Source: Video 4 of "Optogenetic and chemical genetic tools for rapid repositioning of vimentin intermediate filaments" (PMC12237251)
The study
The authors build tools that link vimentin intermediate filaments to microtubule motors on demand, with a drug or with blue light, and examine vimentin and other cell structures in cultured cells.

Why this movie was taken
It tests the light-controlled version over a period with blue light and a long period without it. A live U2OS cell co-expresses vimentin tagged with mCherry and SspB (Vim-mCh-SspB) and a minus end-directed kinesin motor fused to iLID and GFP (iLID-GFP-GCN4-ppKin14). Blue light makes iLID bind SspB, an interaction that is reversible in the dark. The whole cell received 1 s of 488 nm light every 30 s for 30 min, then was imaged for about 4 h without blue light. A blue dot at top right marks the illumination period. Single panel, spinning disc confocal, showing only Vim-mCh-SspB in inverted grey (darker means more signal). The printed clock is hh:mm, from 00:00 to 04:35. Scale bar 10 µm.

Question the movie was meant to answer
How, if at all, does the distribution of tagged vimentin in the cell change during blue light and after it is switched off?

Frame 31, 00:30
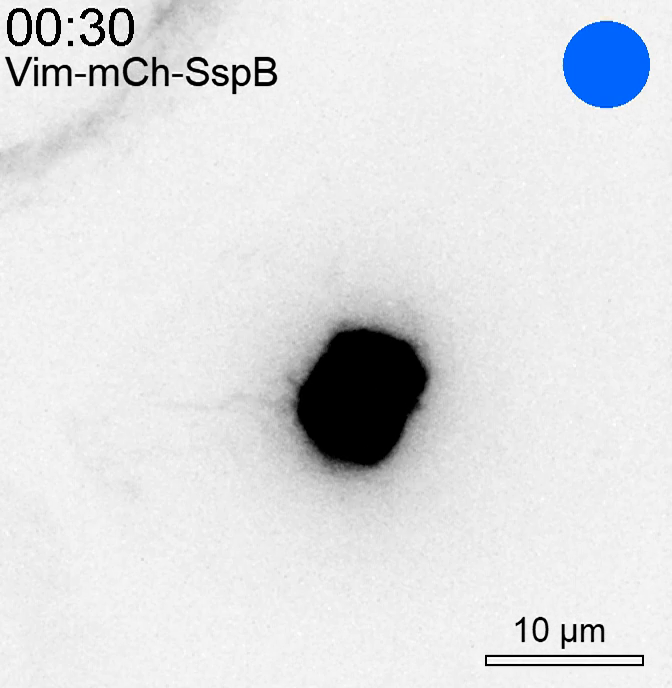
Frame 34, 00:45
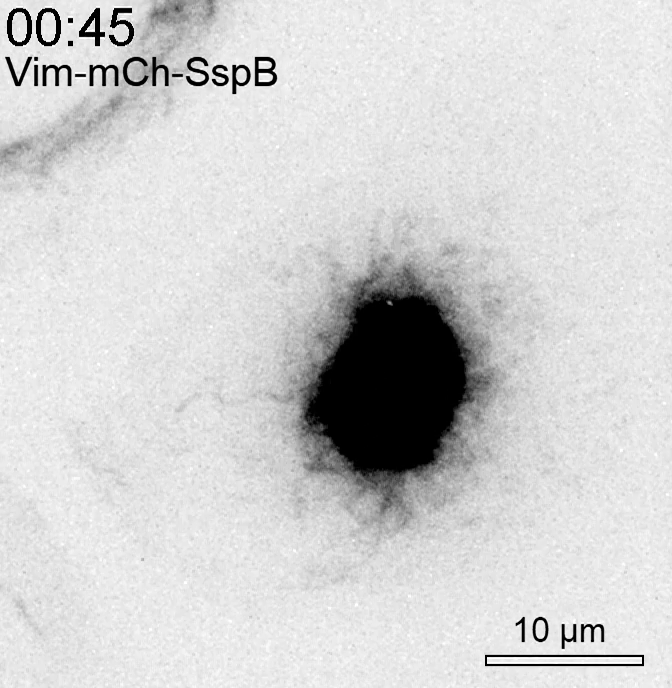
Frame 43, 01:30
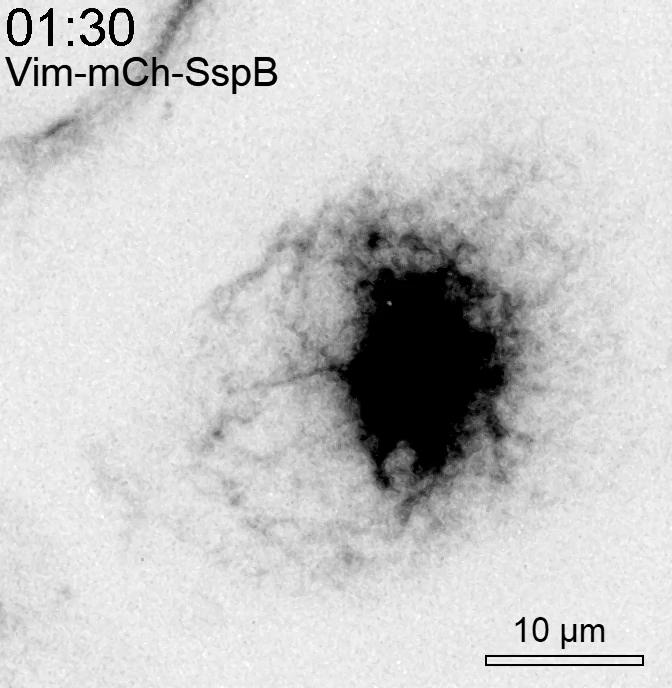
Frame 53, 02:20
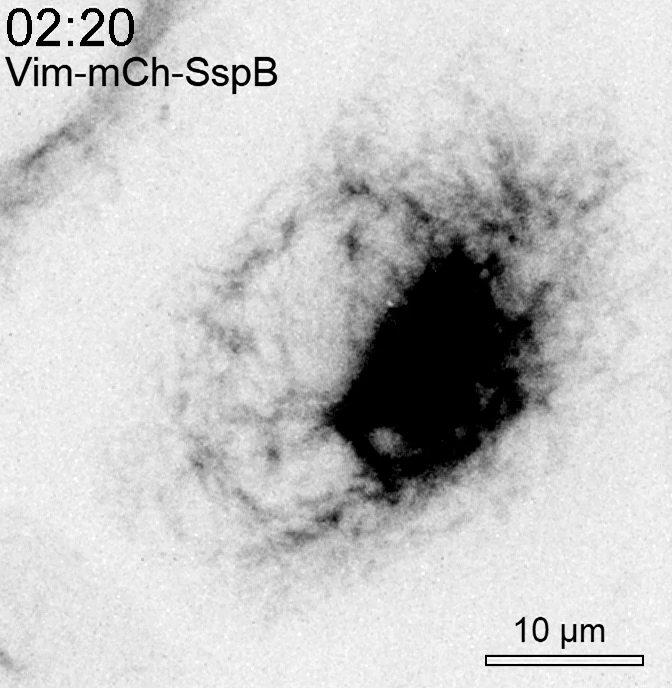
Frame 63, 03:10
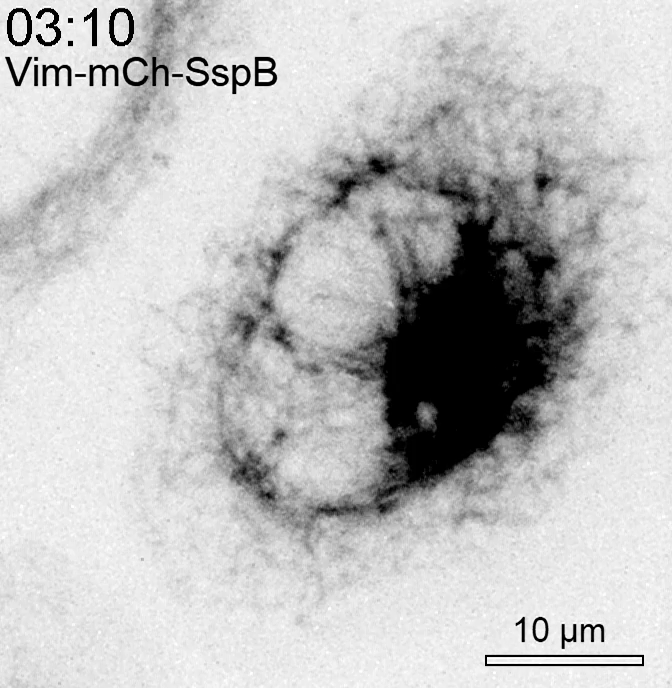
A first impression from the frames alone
Collapse takes minutes, but release takes hours and leaves a persistent dense core. Frames: most peripheral vimentin is gathered by about 00:02-00:10. After light-off the mass is still mostly smooth at 00:35, is fringed by 00:45, is surrounded by mesh by 01:15-01:30, and still contains a large saturated core at 04:35. Established knowledge: the iLID-SspB bond should lapse within minutes or less, and kinesin-1 moves free vimentin filaments far faster than this. Inference: the limiting step is probably a material state created by packing (entanglement, crosslinking or lateral bundling) that outlasts the motor force. Caveat: the cell already had a dense perinuclear mass at 00:00, so part of the core may be normal.

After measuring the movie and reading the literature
Vimentin packs in minutes, spreads back over hours
In one filmed cell, a light-switched motor pulled vimentin filaments into a ball within minutes and they spread back over tens of minutes to hours in the dark; the authors already plot this slow recovery for nine cells and already suggest crosslinking in the packed mesh as one possible cause.

What could not be tested comes first. This movie does not show where the motor is after light-off, its core is clipped in every frame, and no crosslinker, kinesin-1 or illumination-time test accompanies it. The proposed cause, a packed material state, is therefore untested.

What is seen, in 1 of 1 cell, is a strong asymmetry. A light-switched minus-end motor draws tagged vimentin into a ball beside the nucleus, and resolved filament area halves in 2-3 min at all 12 analysis settings. After light-off there is no clear return at 00:35 and a fringe by 00:40-00:45. Half-return takes 40-170 min with matched thresholds, or 30-75 min if the display step is ignored. Fast inward clearing also occurs in 5 of 5 other movies opened, measured in two and judged by eye in three. None has a release phase.

The persistent core is the weak part. Display or exposure changes exactly at light-off. Matching thresholds removes the apparent core jump (60 to 62 µm²). The saturated area was larger before light (150 µm²) than at the end (113 µm²), and after light-off it grew. It may be ordinary perinuclear vimentin, unreleased material or both. Completeness is also open: matched thresholds end at 0.52-0.93 of the start, unmatched ones above 1.1.

Why might release be slow? In another U2OS system the same light-sensitive pair let go with a half-time near 6 min, so bond lapse alone is probably too quick. Rim-first fraying fits filaments escaping a tangled or crosslinked mass, but also weak outward transport. Dark motor binding remains possible: about 40% of transfected cells overexpressed and clustered without light, and the two highest vimentin expressers recovered incompletely, though the highest motor expresser recovered. New tagged vimentin may contribute.

The authors report all this first: 2.5-4 h to recover, some cells reaching only 40-70%, and compaction with trapped crosslinkers as a possible reason. They add weak kinesin-1 force, tail crosslinking and plectin. Fig. 2N plots nine cells; I read four traces back to baseline at 4 h. A reviewer calls incomplete reversal unsurprising given entanglement.

The kinetic observation is right and already published with the same explanation. Nothing in the finding is new. The useful next step is to time motor release, vary illumination length and image the core unsaturated.

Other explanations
1. Slow outward drive alone, no special packed state (about 25%). For: authors say kinesin-1 force may be insufficient. Not excluded by anything measured. Against: nothing decisive.

2. Residual dark binding of multimeric motor to a dense SspB lattice (about 15%). For: about 40% of transfected cells overexpressed and clustered vimentin without light; the two highest vimentin expressers in Fig. S2B both recovered incompletely. Against: the highest motor expresser recovered, 2 of 4 incomplete cells lie among the low expressers, and this cell was spread at 00:00. The v5 dark baseline lost no more than 9% in 5 min, which argues only against strong dark pulling in that cell.

3. New or re-incorporated tagged vimentin builds the mesh (about 10%). For: mesh grows while nominal core area stays at 73-76 µm². Against: clipping hides core loss, and the mesh appears first at the core rim.

4. Display step: explains the core jump at 00:35 and changes estimates of completeness, not the hours-long return.

5. Normal perinuclear vimentin: part of the final core, since the starting saturated area was larger (150 against 113 µm²). This rivals the persistent-core claim only.

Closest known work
Nearest: PMC12237251 (opened; the source): same cell, same kinetics, same proposed cause. Nothing in the finding is left as new; only the clipped, growing core area and the display step are not described there, and these are measurement cautions.
PMC13523554 (opened): iLID/SspB contact-site tether in U2OS, off half-time 5.82 ± 1.62 min at low light, with residual plateaus for longer linkers. Same switch, no vimentin or motor, so analogy only.
PMC7949103 (opened, passages): iLID for GTPases, on/off kinetics stated as seconds; no filaments.
PMC12989643 (opened, passages): review of intermittent motor and cytolinker transport of vimentin; no collapse-and-release experiment in the passages read.
Searches gave nothing closer. Robert et al. 2019, cited by the source, was not found or opened.

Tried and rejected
Single half-return time (my first 80-100 min): withdrawn, because a threshold sweep gives 40-170 min. End recovery of 0.77: withdrawn as a fixed number for the same reason (0.52-0.93 matched, 1.13-1.20 unmatched). Core area as a release measure: rejected, clipped pixels and a display step. First filament count with per-frame noise fell falsely late when the noise box was contaminated; redone with fixed noise. A blank corner gave zero detections to 01:35 but up to 3% later, so late values are slightly contaminated. Front radius unreliable with few filaments. Release phase sought in v6 and v8: none, light on throughout. Duplicate frames: none.

